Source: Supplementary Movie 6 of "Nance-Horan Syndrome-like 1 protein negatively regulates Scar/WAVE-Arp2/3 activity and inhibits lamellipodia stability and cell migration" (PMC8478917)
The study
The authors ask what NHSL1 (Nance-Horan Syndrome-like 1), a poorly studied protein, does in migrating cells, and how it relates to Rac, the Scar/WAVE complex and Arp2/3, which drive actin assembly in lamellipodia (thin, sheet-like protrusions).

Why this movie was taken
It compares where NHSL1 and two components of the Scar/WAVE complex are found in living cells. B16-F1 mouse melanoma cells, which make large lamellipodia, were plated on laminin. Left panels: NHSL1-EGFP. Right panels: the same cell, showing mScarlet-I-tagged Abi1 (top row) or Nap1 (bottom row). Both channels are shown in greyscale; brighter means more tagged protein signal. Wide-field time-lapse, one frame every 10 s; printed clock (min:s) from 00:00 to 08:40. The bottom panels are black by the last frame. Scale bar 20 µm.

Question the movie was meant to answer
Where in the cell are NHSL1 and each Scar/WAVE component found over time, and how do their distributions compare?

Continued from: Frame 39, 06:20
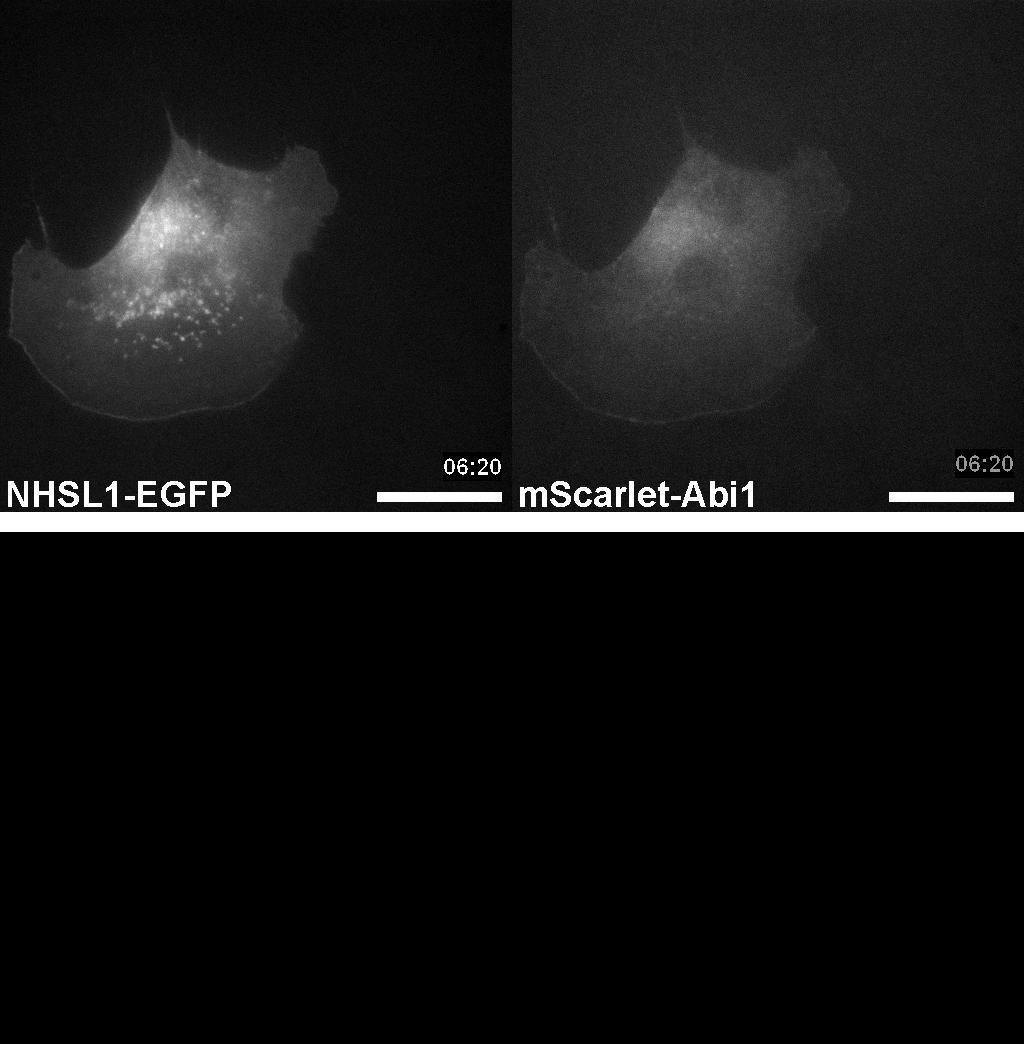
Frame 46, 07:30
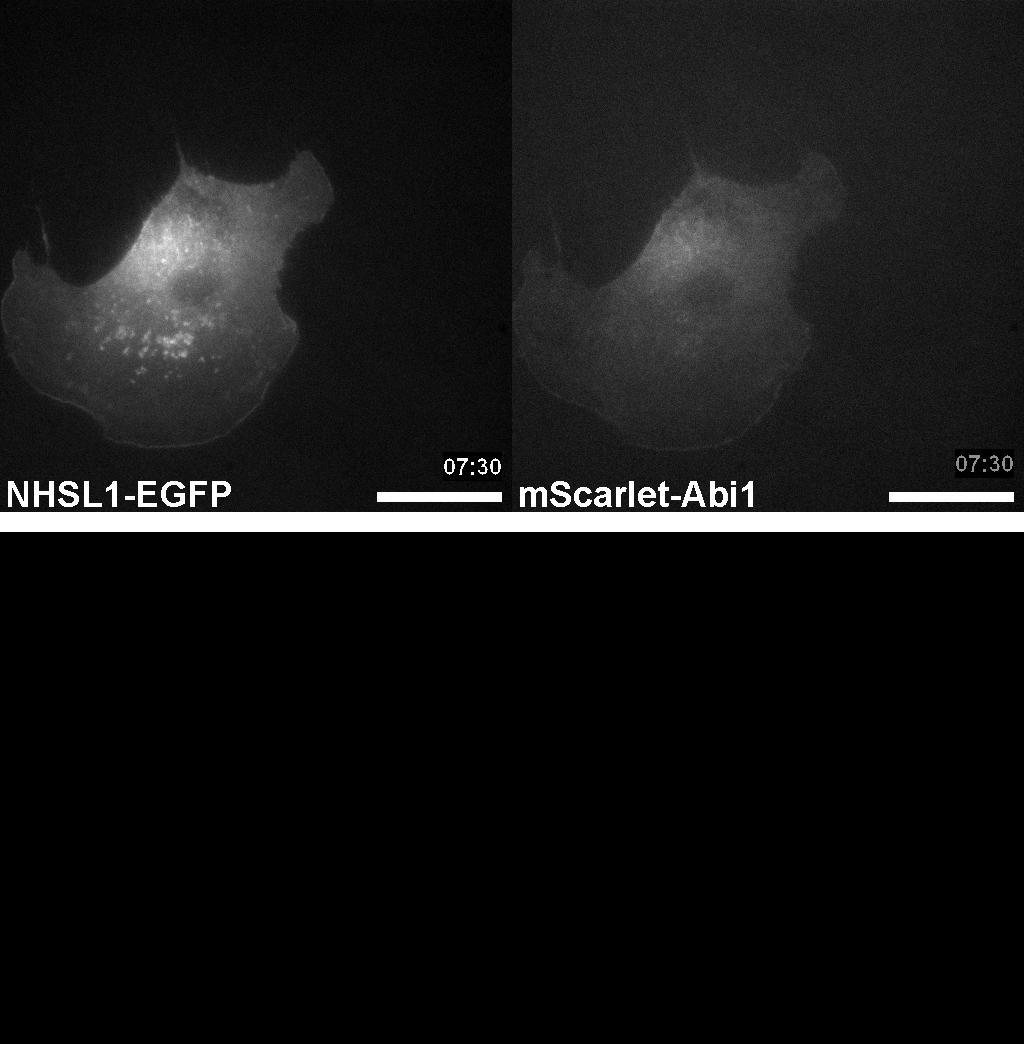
The upper cell keeps crawling, but protrusion along its main front is becoming patchy. The central front gains about 4 µm, while a neighbouring stretch toward the side horn stops and even slips back by about 1 µm, leaving a step from about 06:40. At this break both NHSL1 and Abi1 are missing, although they line the front on either side; Abi1 is dim but still traceable there. From about 07:10 the stalled stretch carries a rim of both proteins again and begins to creep forward, while the break, still without a clear rim, has moved about 4–5 µm along the front toward its centre. A local lapse in Scar/WAVE-driven actin assembly that spreads sideways would explain this, as would a brief hold by adhesions or contraction. The corner beside the old dent, pointed until about 07:00, then rounds into a smooth edge lined by NHSL1.

The abandoned flank narrows at its base into a rounded knob whose outer tip hardly moves, suggesting that contraction draws in its sides while adhesion holds the tip. A faint NHSL1 line on the knob's outer edge means rim loss there is incomplete.

NHSL1 puncta and the nuclear shadow move forward by several micrometres and the tail draws in about 4 µm, so front and rear remain coupled.

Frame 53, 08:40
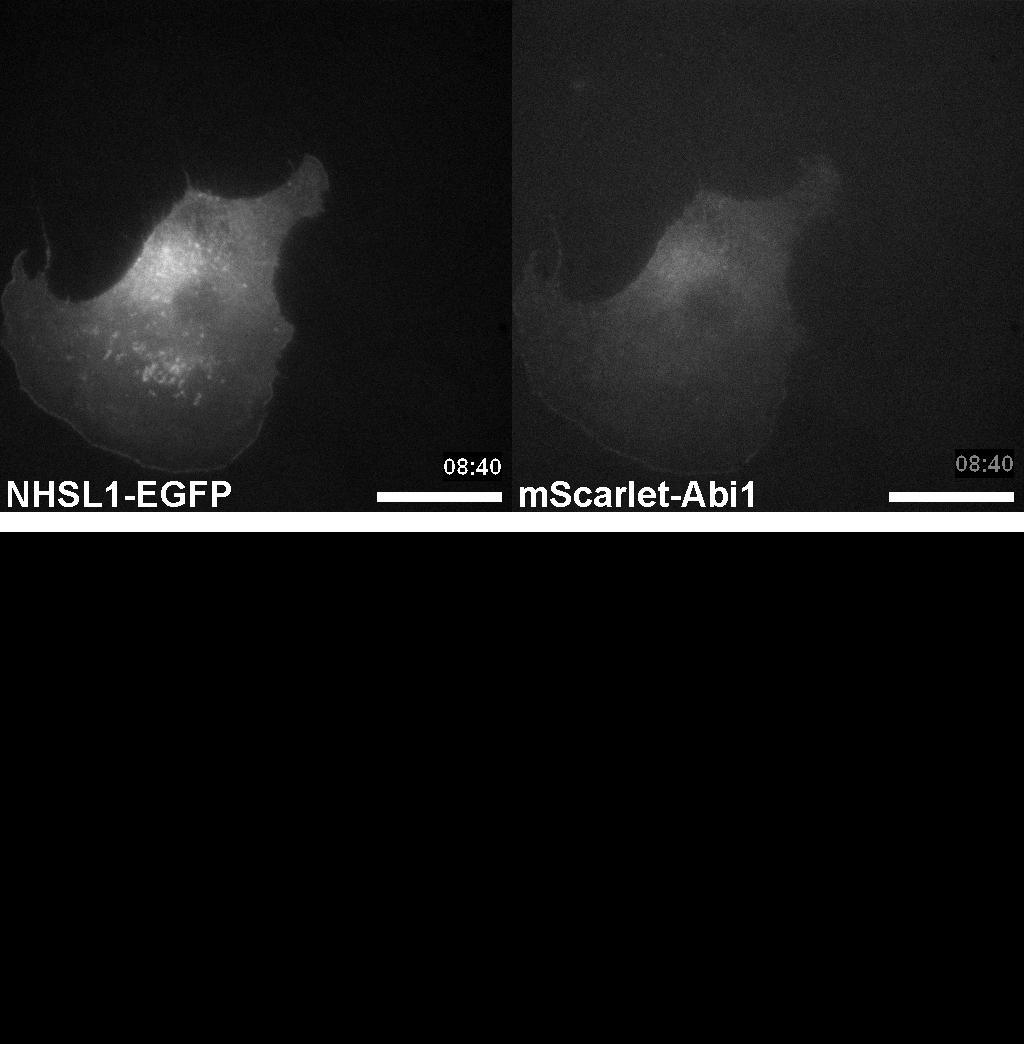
The upper cell evens out its main front while losing protrusion on the side facing the old dent. The stretch that had stalled near the side horn advances again by about 4 µm, with NHSL1 and dim Abi1 along it. The step does not simply fill in: it shifts a further 6 µm or so toward the centre of the front, where each stretch halts or slips back by about 1 µm and loses its clear rim, then regains it and moves on. By about 08:10–08:20 NHSL1 runs along the step itself, and by 08:40 the front is nearly smooth, its centre having gained about 4 µm. The stall was therefore temporary and travelled sideways, probably a moving dip in actin assembly, though adhesion or tension passing along the edge could do the same. The rounded corner by the old dent does not keep protruding: from about 08:10 its margin turns ragged and draws in by 1–2 µm.

The tail body moves in about 4 µm, and the nuclear shadow and NHSL1 puncta also advance, so front and rear stay coupled. The abandoned knob shrinks and its stalk narrows.

NHSL1 still lines the advancing front, with barely visible Abi1 along parts of it. The movie thus supports a lasting shared rim with both subunits at protruding edges, while most of NHSL1's prominent puncta are only weakly matched; whether NHSL1 drives or restrains protrusion remains open.

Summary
Branched actin assembly, probably driven by Scar/WAVE and Arp2/3, pushes each melanoma cell's thin front across laminin while contraction and adhesion release bring up the rear. Actin, Rac and force were not imaged, so these mechanisms come from other work. The lower cell's front advanced about 20 µm in five minutes, turning as its side lobe shrank (from 01:09) and one front corner withdrew (by 04:39); from about 03:30–03:50 the lobe's outer edge regained both proteins and pushed out slightly. The upper cell's front advanced about 25 µm over 08:40. Its tail held until about 02:19, then followed the front, and the cell's spread area stayed nearly constant from then to 07:30. By about 04:20 a dent split its sheet; the main front kept advancing while the side flank retracted from about 05:40 and became a knob by 07:30. From 06:40 a brief stall travelled along the main front and smoothed out by 08:40. NHSL1 lined the advancing edges throughout without obvious fading, with Nap1 until the lower recording ended after 05:00 and with Abi1, increasingly dim from probable bleaching, to 08:40. NHSL1 puncta stayed near the nucleus and moved forward with the cell body.

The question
NHSL1 shares the leading-edge rim with both Scar/WAVE subunits and keeps that position as the edge moves. The movie answers this clearly for Nap1 (00:00, 02:19 and 05:00). For Abi1 it is clear at 00:00 and 02:19, but the rim is faint by 05:00–06:20 and barely visible at 08:40. Rim and protrusion also go together in time: NHSL1 and its partner leave edges that stop or retract and return where they advance again. The distributions differ inside the cell: NHSL1 puncta are prominent, and only about a third carry a distinct Abi1 or Nap1 signal, although most visible Abi1 and Nap1 spots sit on NHSL1 puncta. Some bleed-through is possible, but Abi1 spots fade much faster than NHSL1 puncta, so it cannot explain most of that early signal. Overall, location is well answered and the comparison over time partly, from one cell per subunit. Co-localisation at this resolution shows neither binding nor whether NHSL1 promotes or restrains protrusion; other work reports that NHSL1 binds the complex through Abi1 and restrains persistent migration (PMC10272187).

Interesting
1. NHSL1 puncta cluster near the nucleus and travel with it, and only a minority have a clear Abi1 or Nap1 match. NHSL1 may have a vesicle-associated pool separate from its rim role, or overexpression may create the puncta. Confidence is high in the puncta, low in their identity. Test with endogenously tagged NHSL1, endosome and Golgi markers, and single-colour controls.

2. Rim recruitment looks reversible for NHSL1 and its partner together: both leave the lower cell's side lobe by 02:19 and return by 03:50 as it pushes out, and both leave the upper cell's stalled front at about 06:40–07:00 and return before it advances fully. Curled or folded membrane could add some signal. Confidence is fairly high in the loss and return, low in which comes first at 10 s sampling. Test by faster imaging and edge-velocity cross-correlation with a membrane marker and Rac biosensor, then local photoactivation of Rac.

3. Protrusion breaks up in two ways in the upper cell: its two lobes part company for good, while a stall travels roughly 10 µm along the main front in about 100 s and heals. Neighbouring stretches may compete for Rac, Scar/WAVE or membrane tension, or differ in adhesion. Confidence is high in both events, low in the cause. Test with tension and adhesion reporters, micropatterned laminin and NHSL1 knockout.

